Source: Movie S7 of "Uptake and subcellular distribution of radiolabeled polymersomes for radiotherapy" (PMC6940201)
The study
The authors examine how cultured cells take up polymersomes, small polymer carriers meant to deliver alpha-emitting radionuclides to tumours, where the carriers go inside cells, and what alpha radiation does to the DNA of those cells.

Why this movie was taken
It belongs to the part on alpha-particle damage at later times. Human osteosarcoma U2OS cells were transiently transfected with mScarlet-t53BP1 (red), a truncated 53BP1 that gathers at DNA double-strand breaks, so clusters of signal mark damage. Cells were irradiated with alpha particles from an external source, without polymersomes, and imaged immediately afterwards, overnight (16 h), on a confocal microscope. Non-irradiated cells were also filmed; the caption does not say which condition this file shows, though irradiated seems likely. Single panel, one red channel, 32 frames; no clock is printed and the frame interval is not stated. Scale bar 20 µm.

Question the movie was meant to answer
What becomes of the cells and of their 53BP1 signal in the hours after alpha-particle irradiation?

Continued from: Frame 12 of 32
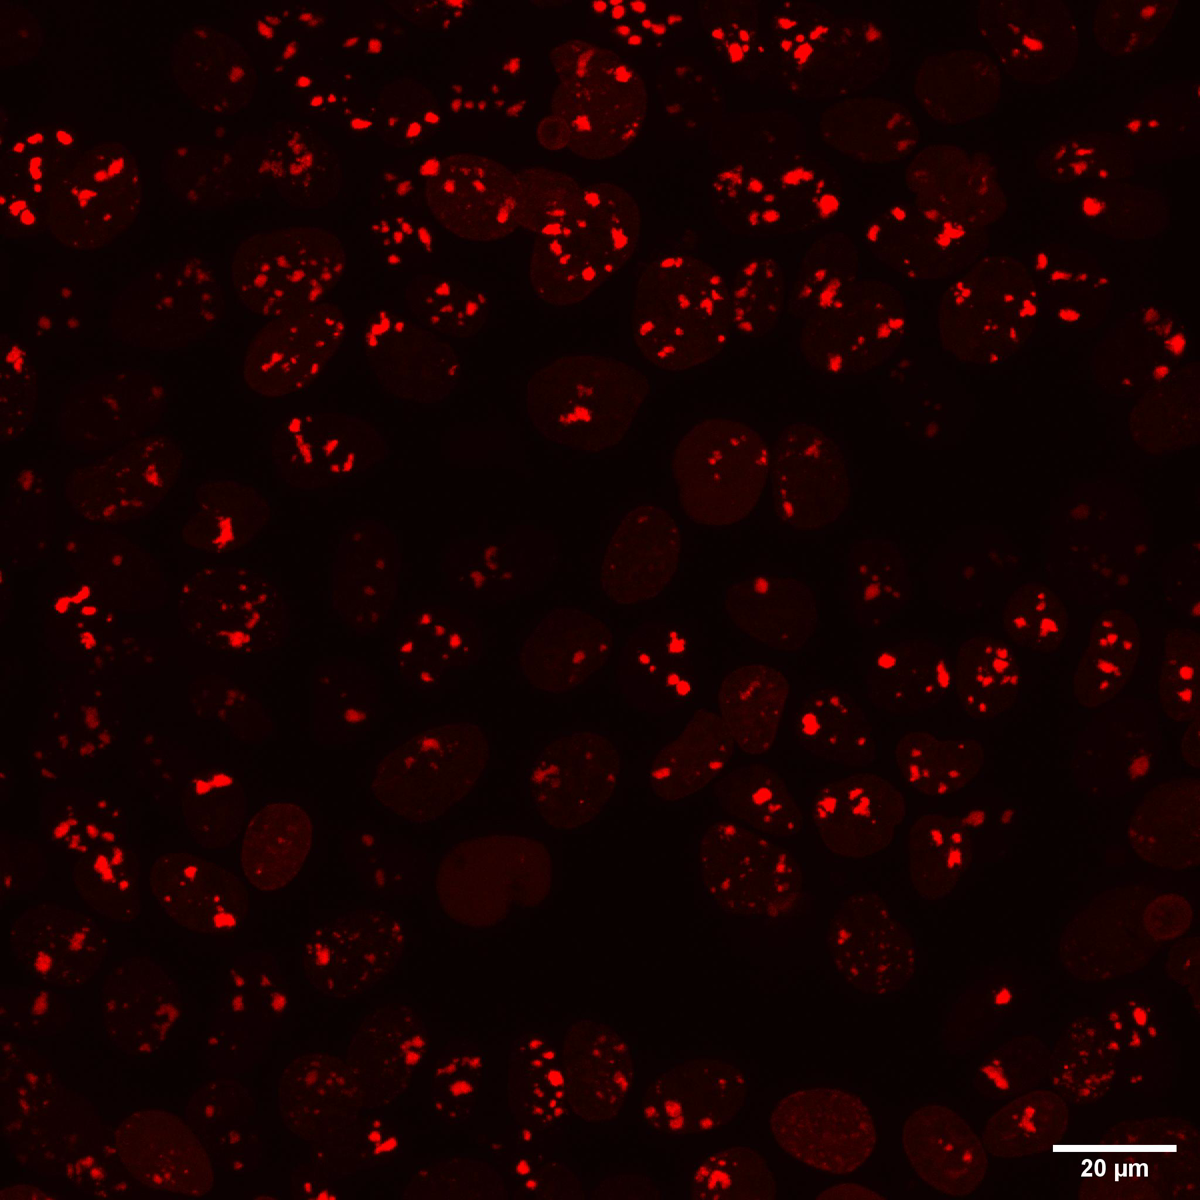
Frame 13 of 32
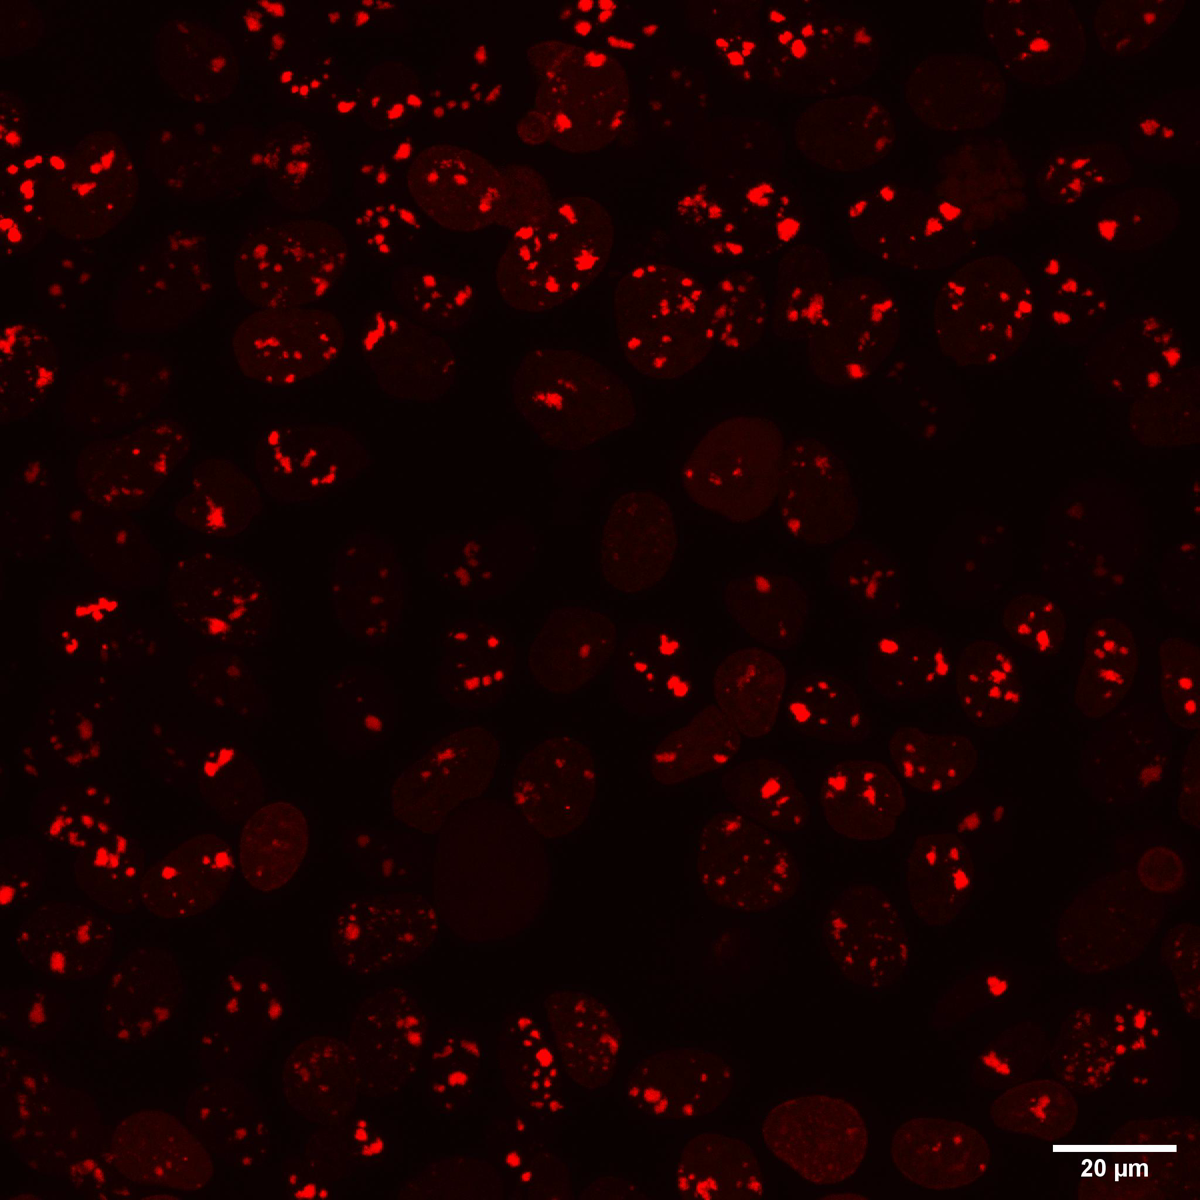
At least one cell now appears to enter mitosis, the first sign of cycling in this film. The large, nearly even nucleus below the centre of the field loses its sharp, notched outline, and its t53BP1 becomes a dimmer, smooth signal across a rounded area about 19 by 23 µm. Nuclear envelope breakdown would do this by releasing the nucleoplasmic pool into a rounding cell. In other work, microtubule motors indent the envelope just before breakdown, so the deep notch I put down to crowding or pulling was probably a prophase sign. Having almost no foci, this cell may have escaped the G2 checkpoint, which damage would hold closed. Chromosomes are not visible, so division is not yet proven.

In the upper right, the lobed nucleus becomes a mulberry of many small lobes, about 15 µm across, and its last foci disappear. It shows no wide, even pool like that of the mitotic cell, so early apoptosis or a lobulated nucleus after failed mitosis are the likelier readings.

Heavily marked nuclei keep their large domains and stay intact. In the rounded nucleus near the centre, the foci now lie across the middle, consistent with further turning, and continue to weaken.

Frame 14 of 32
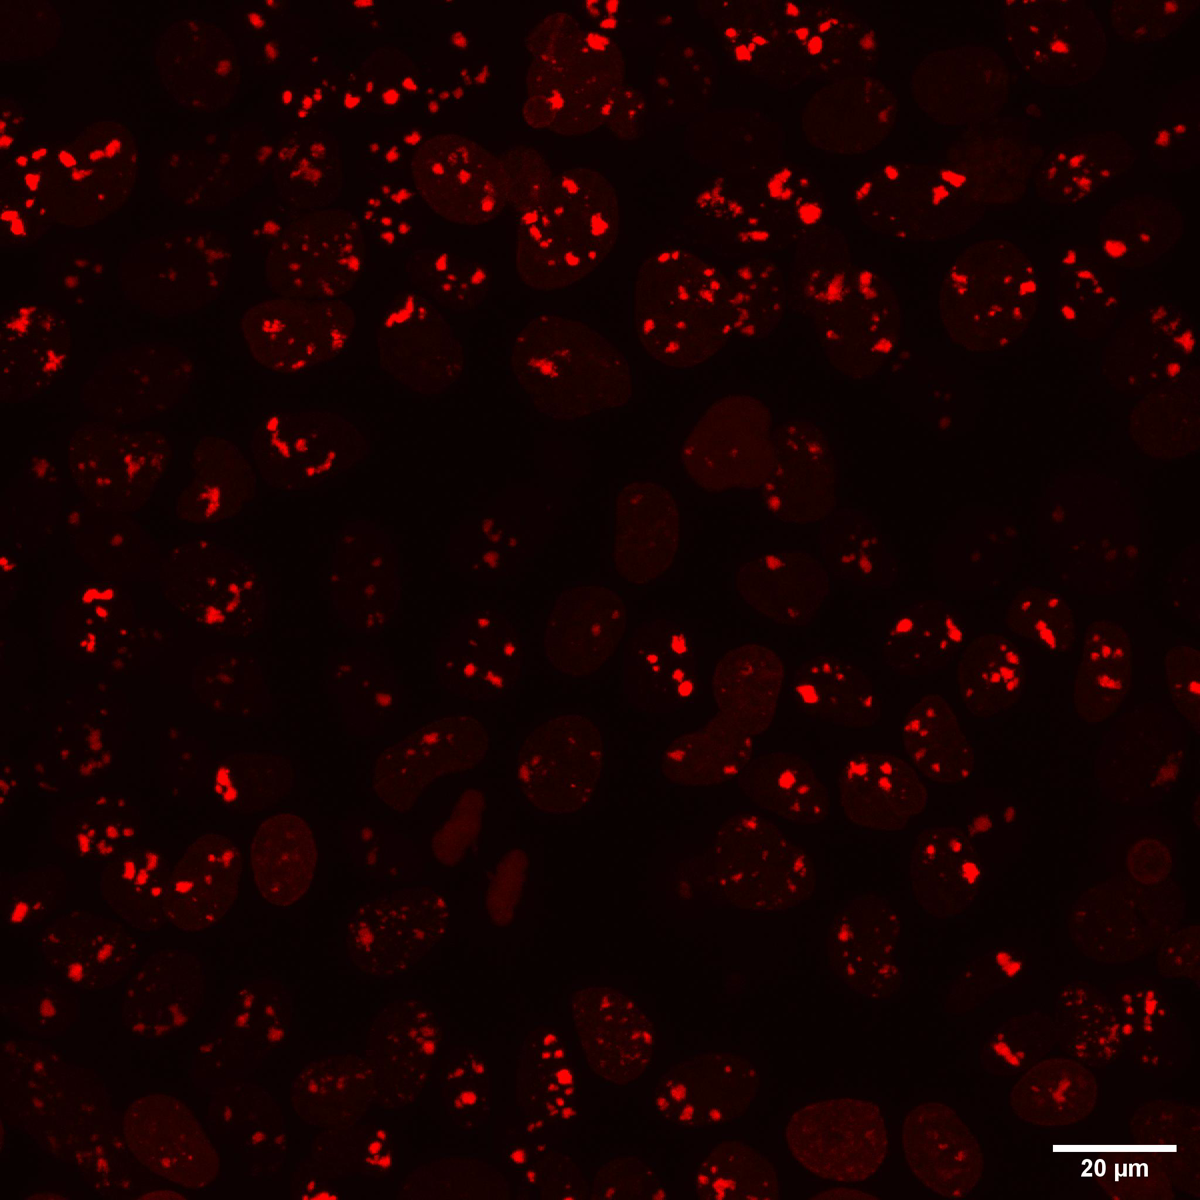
The cell suspected of entering mitosis has now divided. Its smooth, dim pool has given way to two parallel bars, each about 13 µm long and 13 µm apart, the geometry of daughter chromosome sets at telophase. The bars are brighter than the earlier pool, so the daughters are concentrating reporter again, probably by import through re-forming envelopes. Neither shows distinct foci. This fits a cell with little damage, but mitotic kinases keep 53BP1 off breaks until G1 in other work, so inherited breaks could still become marked. The earlier mitotic reading holds, and at least one cell evaded lasting arrest.

Heavily marked nuclei keep their large t53BP1 domains and none visibly divides, consistent with checkpoint arrest, though such a short interval cannot prove it. The rounded nucleus near the centre, by contrast, has lost most of its focal signal over the last few frames and is now indented, with only about three weak foci.

The mulberry-shaped nucleus in the upper right stays single, lobed and without clear foci, and no daughters separate from it, so its fate stays open. The upper nucleus carrying the 5 µm body becomes more lobed, and a small focus-bearing mass now adjoins its other side, perhaps a bleb or an overlapping body.

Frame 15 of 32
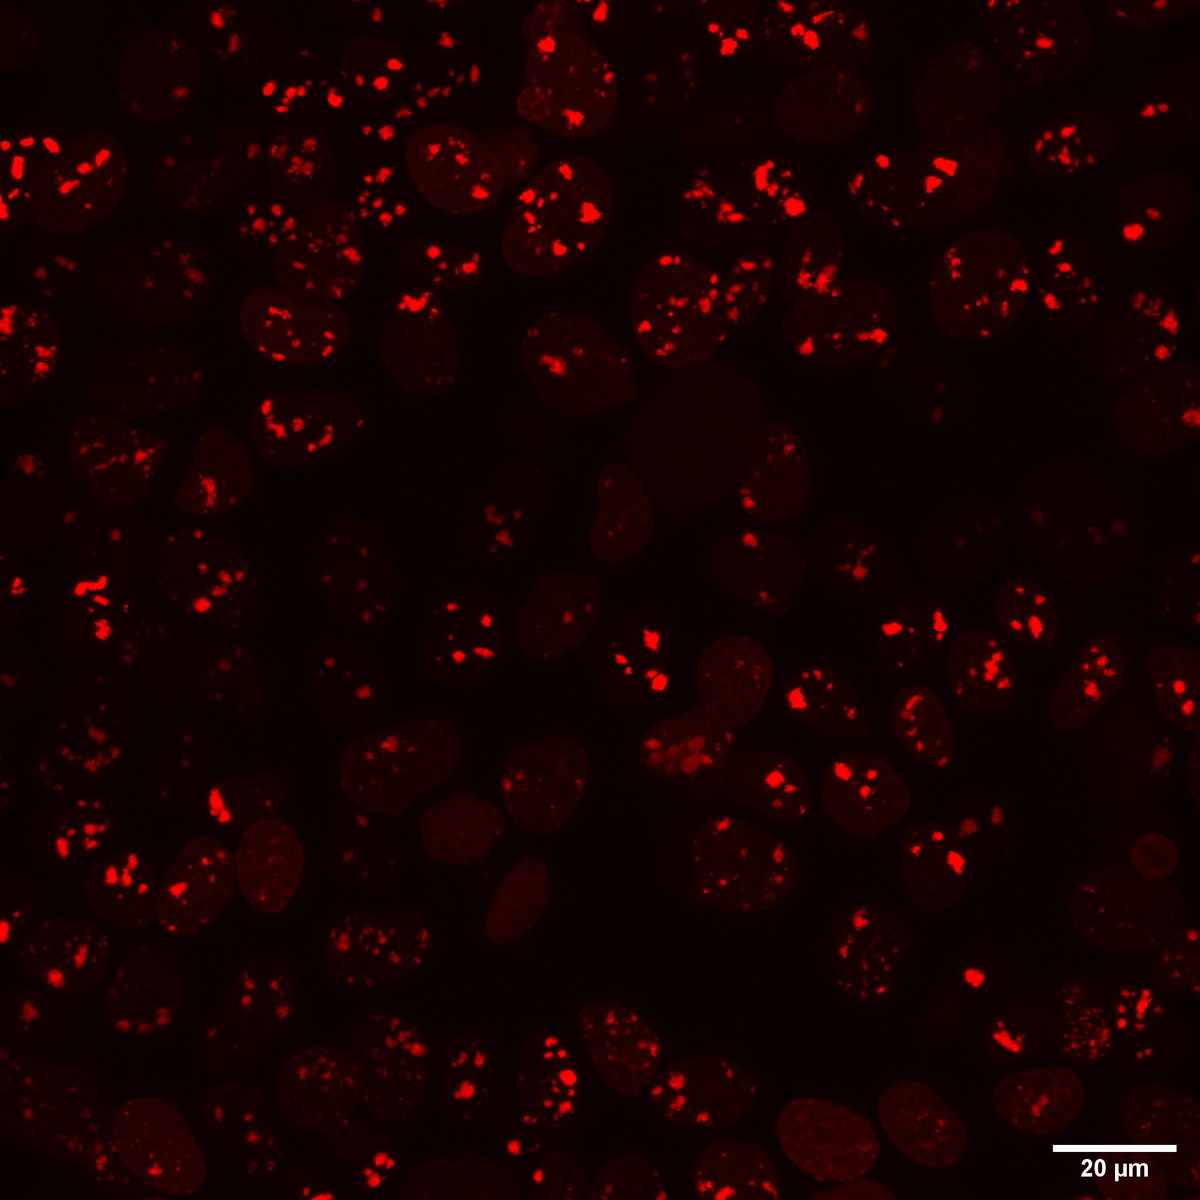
A second cell now appears to enter mitosis, and it is one that carried damage. The rounded nucleus near the centre, which I followed as it turned, gives way to a much dimmer, even t53BP1 pool about 23 µm across. Its envelope has probably broken down, letting the reporter spread through the rounded cell. Its foci did not vanish at this step alone: the summed signal had already fallen by more than 80% over the previous three intervals, leaving a few weak spots in an indented nucleus. Repair before division is possible, but in other work mitotic kinases may already strip 53BP1 from breaks as cells approach mitosis (PMC4270212), so the breaks may persist unmarked. The indentation beforehand again resembles prophase.

The first cell's daughters have swollen from bars into rounded nuclei about 12–15 µm long, consistent with chromatin decondensing behind rebuilt envelopes. Neither shows clear foci yet, so little inherited damage is marked.

Heavily marked nuclei keep their large domains without dividing, and one in the upper right swings its column of foci into a row. Broad, soft lumps now overlap the nucleus below the bean-shaped pair's junction, perhaps the apoptotic remains passing over it, though fragmentation of that nucleus cannot be excluded.

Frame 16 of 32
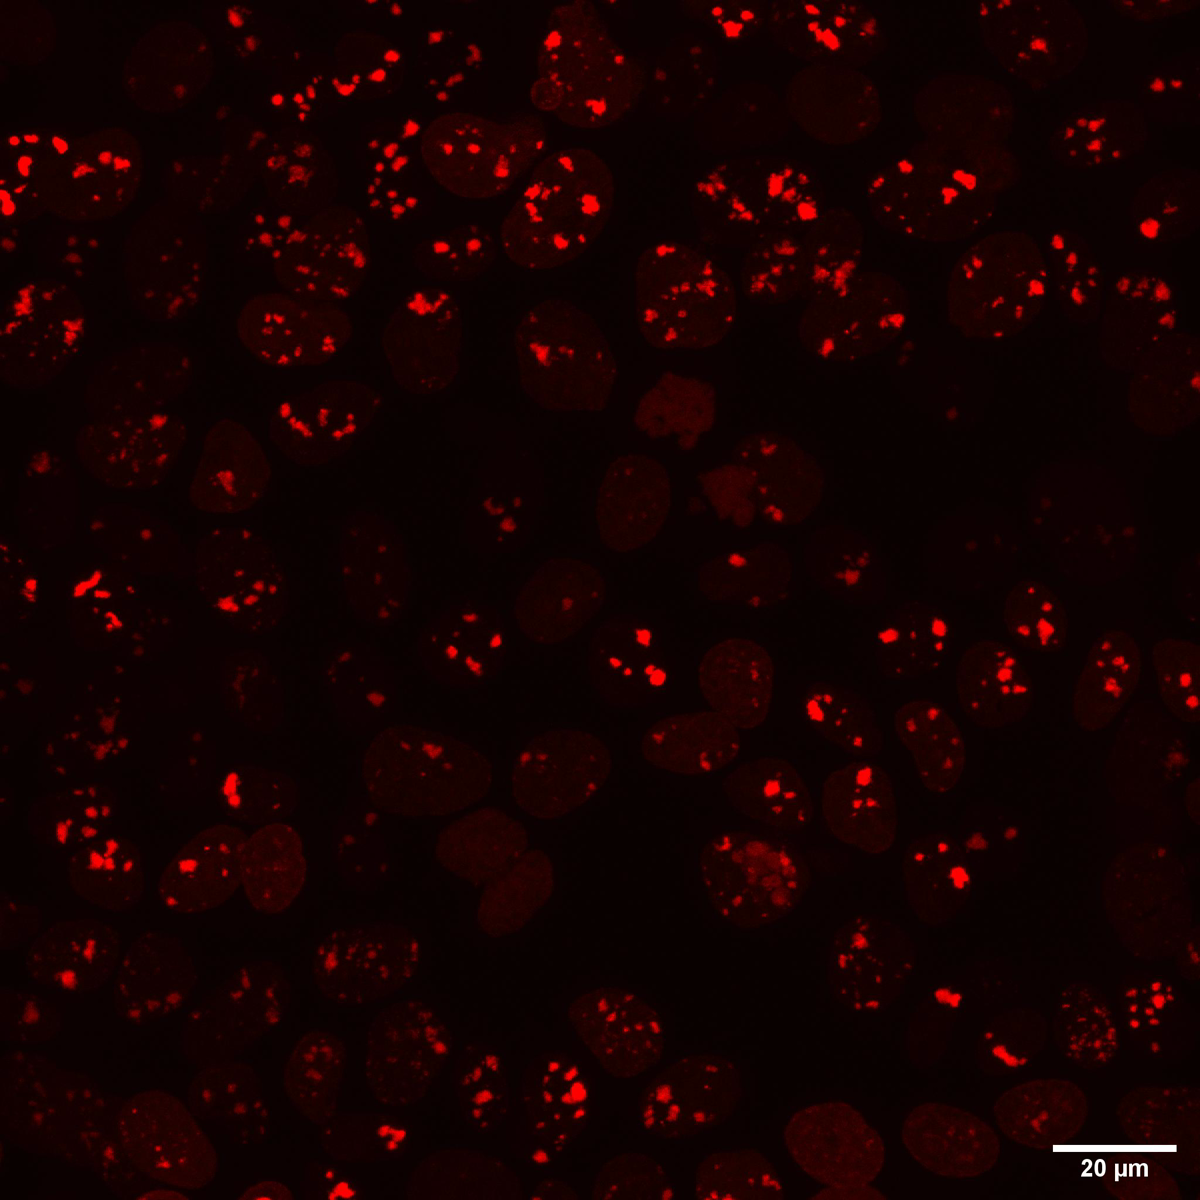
The second mitotic cell has divided. Its large, dim t53BP1 pool is replaced by two brighter bodies about 12 µm across and 16 µm apart, the lower one overlapping a marked neighbour. The reporter is probably being imported into re-forming daughter nuclei. Unlike the first cell's smooth daughters, these are lobed and ragged, and a faint speck lies beside the lower one. Incomplete decondensation could explain the outline, but so could missegregated chromosomes, with the speck a possible micronucleus. Neither daughter shows clear foci yet, so whether the breaks seen as foci before mitosis were inherited remains open.

The first cell's daughters now touch and still lack distinct foci, so little damage has been re-marked after division.

The nucleus I suspected of fragmenting is intact, with its own foci. The soft lumps now overlie another nucleus about 23 µm away, which supports mobile remains, probably carried by a living cell. Heavily marked nuclei keep their large domains and still do not divide.

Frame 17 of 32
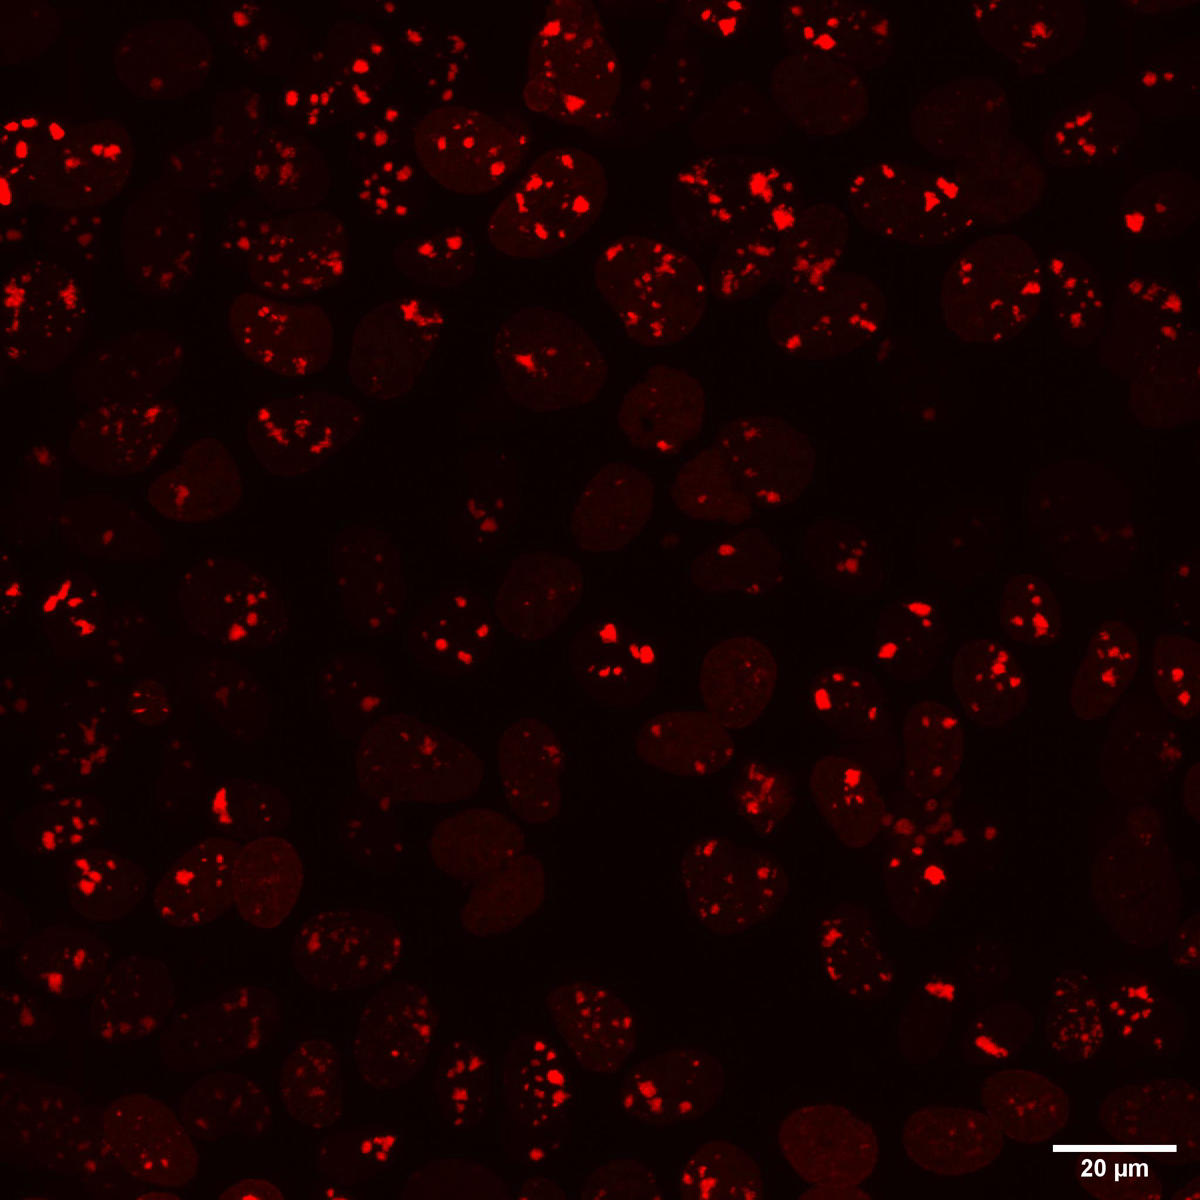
The second dividing cell has passed damage to its daughters, or acquired it during division, and now marks it. Both daughters have lost their ragged outlines and filled out into smoother nuclei about 13 µm across, so the earlier lobing mostly reflected incomplete decondensation. Foci appear as they round up: the upper daughter gains a bright t53BP1 domain at its edge and fainter spots, and the lower one a small focus clear of its overlapped neighbour. In other work, breaks carried through mitosis regain 53BP1 in G1, when mitotic kinase inhibition lifts; 53BP1 bodies over under-replicated DNA also form then. The foci lost before and during mitotic entry were therefore probably not all repaired. The faint speck persists apart from the lower daughter, so micronucleus or debris remains open.

Of the first cell's daughters, the upper shows one small focus at its edge and the lower none. Most heavily marked nuclei keep large domains undivided. The apoptotic-looking lumps have left the nucleus they covered, which is intact with its own foci, and lie compacted about 13 µm away. A second cluster of bright lumps now appears some 26 µm from that nucleus, so more than one mass of remains is present.

